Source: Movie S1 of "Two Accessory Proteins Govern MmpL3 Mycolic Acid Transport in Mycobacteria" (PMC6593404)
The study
The authors look for proteins that associate with MmpL3, a membrane transporter of Mycobacterium smegmatis and M. tuberculosis, and test what those proteins do, partly by switching off their genes with CRISPR interference (CRISPRi) induced by anhydrotetracycline (ATc).

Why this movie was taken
It is the uninduced control (no ATc, so the knockdown is not switched on) for a companion movie in which ATc is added. The strain is M. smegmatis MGM6433, carrying a CRISPRi construct against ttfA (MSMEG_0736). Live cells grow in a microfluidic plate at 37°C, after 3 h of equilibration. Single panel, YFP channel shown in green: MalF(1,2)-mCitrine, a marker that labels the cell membrane uniformly. One image per hour for 16 h (17 frames), 250 ms exposure. No clock is printed. The bar in the frames is labelled 5 µm; the caption says 2 µm, so the scale is uncertain.

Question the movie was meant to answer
How do the number, length and shape of the cells behave over 16 h when the knockdown is not induced?

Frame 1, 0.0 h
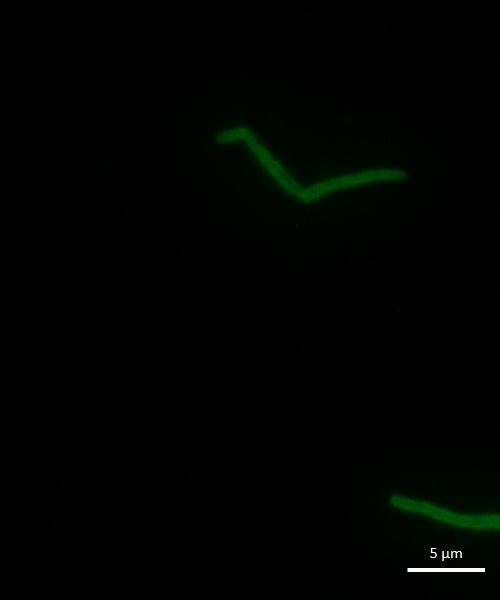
These are *Mycobacterium smegmatis* rods, which build their envelope mainly at the poles. New peptidoglycan, arabinogalactan and mycolic acids are added near the tips while the side wall stays largely inert. Mycolates are made in the cytoplasm as trehalose monomycolate, and MmpL3 moves this lipid across the inner membrane to build the outer mycomembrane. In other work, blocking MmpL3 stops growth. The CRISPRi construct targets ttfA, whose product is being tested as an MmpL3 partner. Without ATc, ttfA should be expressed, so this movie gives the baseline for elongation and division.

At the start, the cells look intact: MalF-mCitrine runs along each rod without gaps or swollen poles, and the lower cell, cut off by the field edge, shows faintly brighter margins, as expected for a membrane label. The upper group is a rod-width chain with two sharp bends. These are probably division sites where daughters have snapped into a V but remain joined, since mycobacterial sisters often separate by abrupt wall fracture; no septum is resolved, so a single bent cell remains possible. The segments measure about 2, 6 and 7 µm by the 5 µm bar, which gives a more plausible rod width than 2 µm would. Growth itself cannot be judged yet.

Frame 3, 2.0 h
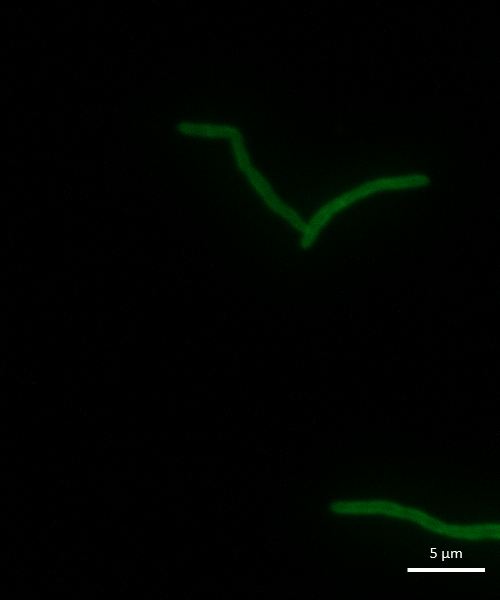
The rods are elongating steadily with ttfA uninduced, so envelope supply is keeping up with growth. The upper group's summed length rises from roughly 14 to 18 to 21 µm by the 5 µm bar, which extrapolates to doubling in about 3–4 h, near normal *M. smegmatis* growth.

The lower cell is also preparing to divide. At 1 h MalF-mCitrine marks a bright band across its bend, probably a septum, where two membranes lie back to back; the band is gone at 2 h, but no gap is visible there, so it is not yet clear whether the sisters have parted. The visible tip moves away from this bend while the bend itself shifts little, as expected if new wall is inserted near the pole.

The V now looks like a true division site: by 1 h the right-hand rod has a blunt end projecting past its neighbour, and this persists at 2 h. Probably its new pole is growing and sliding past its sister, though the two still touch. The upper bend remains continuous, with the short arm lengthening from about 2 to 3.5 µm, so sister cells or one bent cell are both possible. Poles are not swollen.

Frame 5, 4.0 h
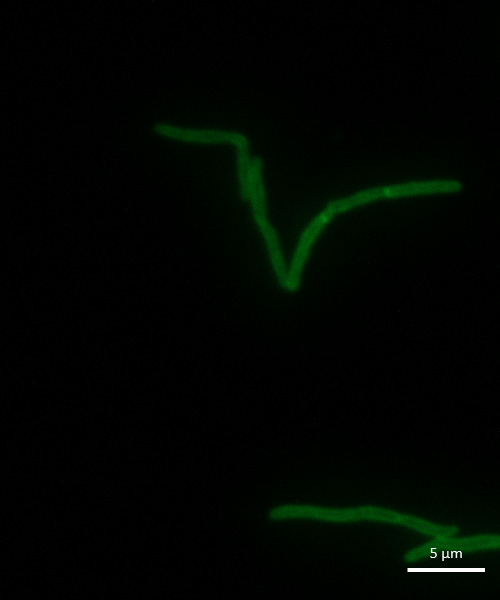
The cells are now dividing as well as elongating. By 3 h, MalF-mCitrine marks narrow bright bands across several rods, and at 4 h the right-hand rod carries two, about 4.5 µm apart. These are probably septa, where two new membranes lie back to back and double the signal. Most other 3 h bands are faint or lost at 4 h, so their fate is unclear.

Sister cells have also separated at two places, in the middle rod and in the lower chain, there at the bend that carried a band at 1 h. Their blunt ends are offset by 3 h and overlap by 4 h, probably because growth at both new poles pushes the sisters past each other. At the V, the left sister's end has caught up, so it probably grows too.

The right-hand rod shows a small step at 4 h about 1 µm beyond its inner band. If the step is a break and the band a septum, they enclose a piece far shorter than a normal daughter, so this division may be misplaced.

The upper group totals at least 30 µm, still doubling in roughly 3–4 h. A 3 h band lies less than 1 µm from the sharp upper bend, so a division site probably sits beside that bend. Poles remain unswollen.

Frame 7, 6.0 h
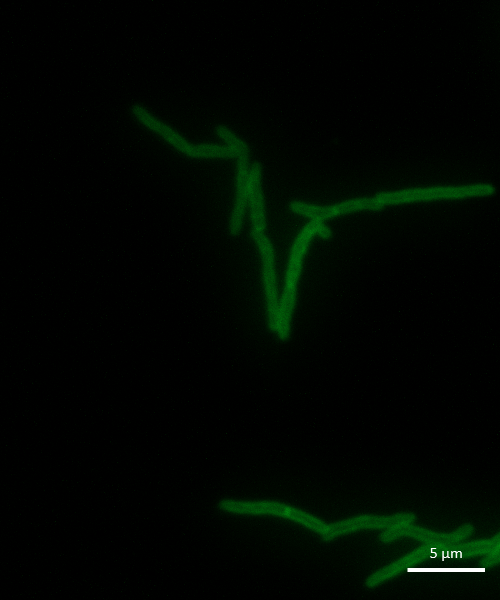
The cells are completing one round of division and starting the next. At 5 h, MalF-mCitrine marks a band in the upper left arm and another in the lower chain, and by 6 h both sites are sharp kinks, probably where the outer wall broke on one side and the sisters snapped into a V. Other sites take longer: the band seen beside the upper bend at 3 h gives a projecting blunt end by 5 h, and the middle rod's 3 h band shows only a sideways step by 6 h. Septation therefore leads to separation after one to about three hours.

In the right-hand rod, the outer 4 h band becomes a small step by 6 h. The short piece between the inner band and the earlier step swings aside at 5–6 h, leaving a stub about 1.2 µm long from the rod's axis. It is probably a minicell cut off by two closely spaced divisions, though a side branch is possible.

The lower-left daughter already carries a new band, about 4 µm from its tip and 3 µm from the fresh kink, so it was probably committed to dividing before its sister separated. Blunt ends elsewhere lengthen past one another, consistent with growth at new poles. The upper group totals roughly 48 µm, so mass growth holds near its earlier rate.

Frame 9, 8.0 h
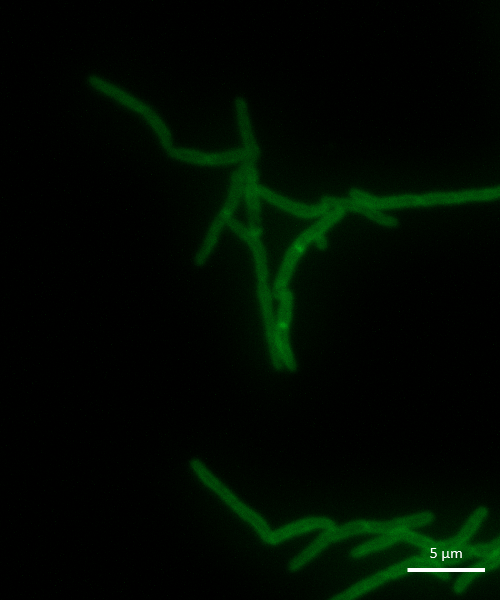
The population is now in its next division round with growth undiminished. In the lower-left cell, the MalF-mCitrine band seen at 6 h is a kink by 7 h and a sharp V by 8 h, supporting septation followed by wall rupture. Its outer daughter lengthens from about 4.0 to 6.8 µm and the inner one from about 2.8 to 4.4 µm. The outer cell, which keeps the older pole, adds more wall, but both grow by roughly 60–70%, so most of the gap follows from their unequal size at birth. In other work the old-pole sister is both larger and faster growing (PMC5871693); this pair shows the size difference clearly and a rate difference only weakly.

In the right arm of the original V, a step between sisters appears by 7–8 h, and each side then carries a bright band, probably septa forming in both daughters. The upper of these cells now extends a tip past the stub, about 1 µm at 7 h and 2.5 µm at 8 h, while the stub does not lengthen. That fits a minicell pushed aside by its sister's growing new pole.

The middle rod's sisters separate by 7 h, and other new poles also slide past their sisters, converting chains into crossing branches. The upper group's visible length reaches roughly 70 µm, even with one rod leaving the field, so the 3–4 h doubling persists. Poles are unswollen.

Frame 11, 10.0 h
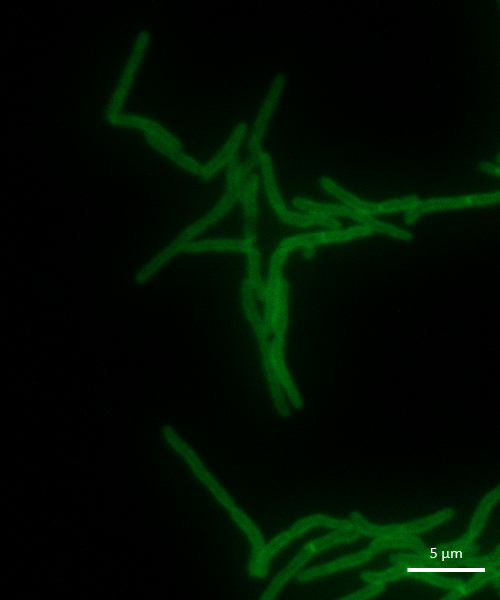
The cells keep cycling through elongation, septation and separation, so division still limits length with ttfA uninduced. In the upper left arm, the two neighbours have each broken at an internal site. The outer bend sharpens at 9 h and is a tight V by 10 h, while the inner cell, which carried a MalF-mCitrine band at 8 h and is gently curved at 9 h, snaps within the following hour. Their close timing fits sisters dividing nearly in step, and in other work *M. smegmatis* sisters snap apart in about 10 ms (PMC4999543), far too fast for hourly frames to resolve.

The lower-left V now shows what follows fracture: both blunt ends just pass the vertex at 9 h and project nearly 2 µm by 10 h, so new poles were growing within about two to three hours of the first kink. The outer daughter reaches about 11 µm from 7 µm at 8 h and has a slight notch about 6 µm from its tip, probably its next division site.

In the right arm, the lower bright band is gone by 9 h and the upper one is only faint, at what becomes the bend. The stub beside it stays about the same length. Sisters grow alongside each other in the crowded middle, making summed length unreliable. Poles remain unswollen.

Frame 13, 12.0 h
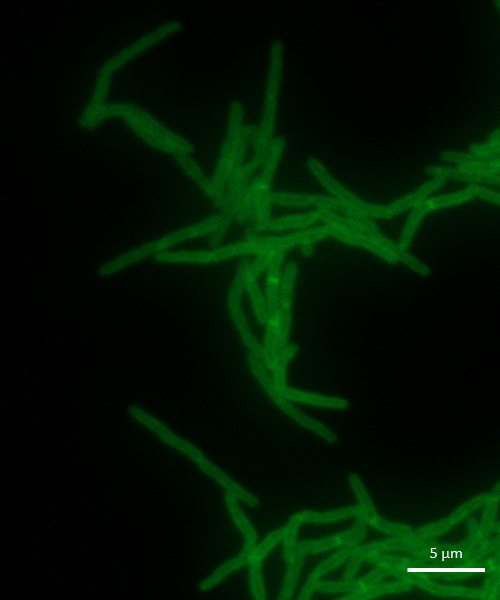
The cells have entered another division round without slowing, and the band–fracture–slide sequence repeats in several rods. In the lower-left lineage, the notch in the long outer cell becomes a kink at 11 h and a separated overlap by 12 h, confirming it as a division site. The outer sister already carries a MalF-mCitrine band midway along its length at 11 h. It reaches about 10 µm by 12 h, probably as two compartments of roughly 5 µm, so long rods need not mean blocked division.

In the descending bundle, a band at 11 h is a sharp bend by 12 h, with a roughly 4 µm daughter swung aside. In the right arm, the band at 10 h becomes a kink more slowly, so the delay to rupture varies. The short new pole there lengthens from about 1 to 3.5 µm.

Fresh bands mark the bundle, and neighbouring cells crowd in from outside the field. Visible poles remain unswollen, consistent with intact envelope supply.

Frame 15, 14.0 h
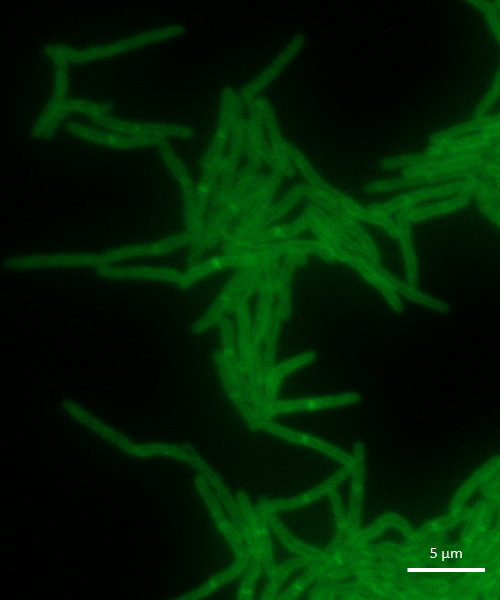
The cells have gone through fractures and into new septation within two hours, so the division cycle shows no sign of slowing. The freed daughter of the descending bundle had about 4 µm visible at 12 h. It shows nearly 6 µm at 14 h and now carries a MalF-mCitrine band near its middle, absent at 13 h, so it probably built a septum between one and three hours after snapping free. The neighbouring rod's visible part grows from about 4.5 to 6.5 µm and gains a similar band in the same hour.

The straight rod at the top kinks by 13 h and is a sharp V by 14 h. In the upper left, an open bend becomes a right angle and then an overlap with a projecting blunt end, consistent with new-pole growth after fracture. In the lower of the two leftward arms, a kink at 13 h is a V by 14 h. The long lower-left cell gains a sharp bend and a step, supporting its reading as several compartments.

The 12 h bundle bands are gone, their fate hidden as rods pack in parallel. Growth behind the leftward arms probably helps push their tips outward. Visible poles stay unswollen.

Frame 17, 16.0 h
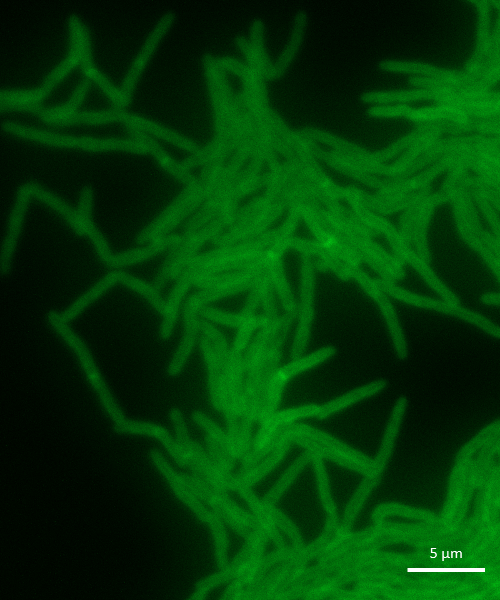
The cells end the movie still cycling, so 16 h without induction shows no loss of growth or division. The freed daughter's MalF-mCitrine band at 14 h gives way to a kink by 16 h, while its neighbour bends at its band site within an hour, again showing a variable delay between probable septum and rupture. In the upper left, a straight outer cell snaps into a V by 15 h, and a blunt new pole beside it then extends. The outermost lower-left segment lengthens from about 5 to 8 µm and gains a mid-length band. A leftward rod breaks near its middle by 16 h and its outer half swings into contact with that segment, so their junction is probably not a division site.

The central group now interlocks with its neighbours, preventing counts, and pile-up probably explains the brighter middle. Cell number has clearly multiplied, width stays uniform and visible poles remain unswollen, consistent with working envelope assembly; linking this to TtfA needs the ATc comparison.

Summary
*M. smegmatis* elongates by adding envelope near its poles, then divides by building a septum and breaking the outer wall. With ttfA uninduced, this cycle ran throughout the movie. The upper group lengthened from about 14 µm at 0 h to at least 30 µm at 4 h and nearly 70 µm at 8 h (5 µm bar), doubling in roughly 3.5 h. MalF-mCitrine bands, probably septa, appeared from 1 h in the lower cell and from 3 h elsewhere. Many band sites later became steps, kinks, Vs or overlaps, as at 4–6 h in the right arm and 6–8 h in the lower-left lineage, which fits septation followed by wall fracture. Blunt ends then lengthened past their sisters, so new poles probably began growing within two to three hours. One division in the right arm probably cut off a minicell, a stub of about 1.2 µm that did not grow from 6 to 12 h. Repeated breaking and sliding turned two sparse chains into branching bundles by 12 h and interlocked masses by 16 h, joined by cells from outside the field. New bands and kinks were still forming at 16 h, while visible poles stayed unswollen.

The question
The movie answers shape clearly, and number and length partly. Cells multiply many-fold (0, 4, 8, 12 and 16 h), but crowding and cells crossing the field edge prevent exact counts, and summed length is reliable only to about 8 h. Individual segments stay at several micrometres; the longest rods, about 10–11 µm at 10–12 h, later kinked or split, so division keeps limiting length. Absolute lengths depend on the uncertain scale, though the 5 µm bar gives a plausible rod width near 0.9 µm. Apart from the stub, visible cells remain narrow rods of even width, without bulging, although the packed centre is unresolved at 16 h. In the ATc companion, one colony's area also doubles in about 3.4 h over the first 8 h, then slows to about 4.4 h, and its cells look shorter and crossed by more bands. That contrast suggests TtfA supports growth and division, but it rests on one field each, and overlap makes late areas underestimates. An unmodified strain would be needed to exclude leaky knockdown here.

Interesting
1. Band-to-break delay varies: some sites kink within an hour, others take two, and the middle rod's 3 h band site separates only at 6–7 h. Wall hydrolysis or mechanical load, such as pushing by neighbours, may set the timing. Confidence is moderate, because hourly frames are coarse. Imaging every few minutes with a septal wall label, in isolated and crowded cells, would test this.

2. Sisters are born unequal but grow at similar relative rates. After the lower-left division the outer, old-pole cell went from about 4.0 to 6.8 µm and the inner from 2.8 to 4.4 µm between 6 and 8 h, gains of roughly 70% and 60%. Faster growth of the old-pole sister is known in mycobacteria (PMC5871693), but this pair shows it only weakly. Pulse-chase with fluorescent D-amino acids and lineage tracking would test it, and would show whether TtfA depletion affects both poles equally.

3. The stub suggests that uninduced cells occasionally divide twice about 1 µm apart. A piece that small may lack a chromosome or a growing pole, which would explain why it stayed static while its sister grew past it. Confidence is moderate that it is a minicell and not a branch, from one case. A DNA stain and a Wag31 reporter would decide, and counting such pieces with and without ATc would show whether TtfA loss makes misplaced septa more common.

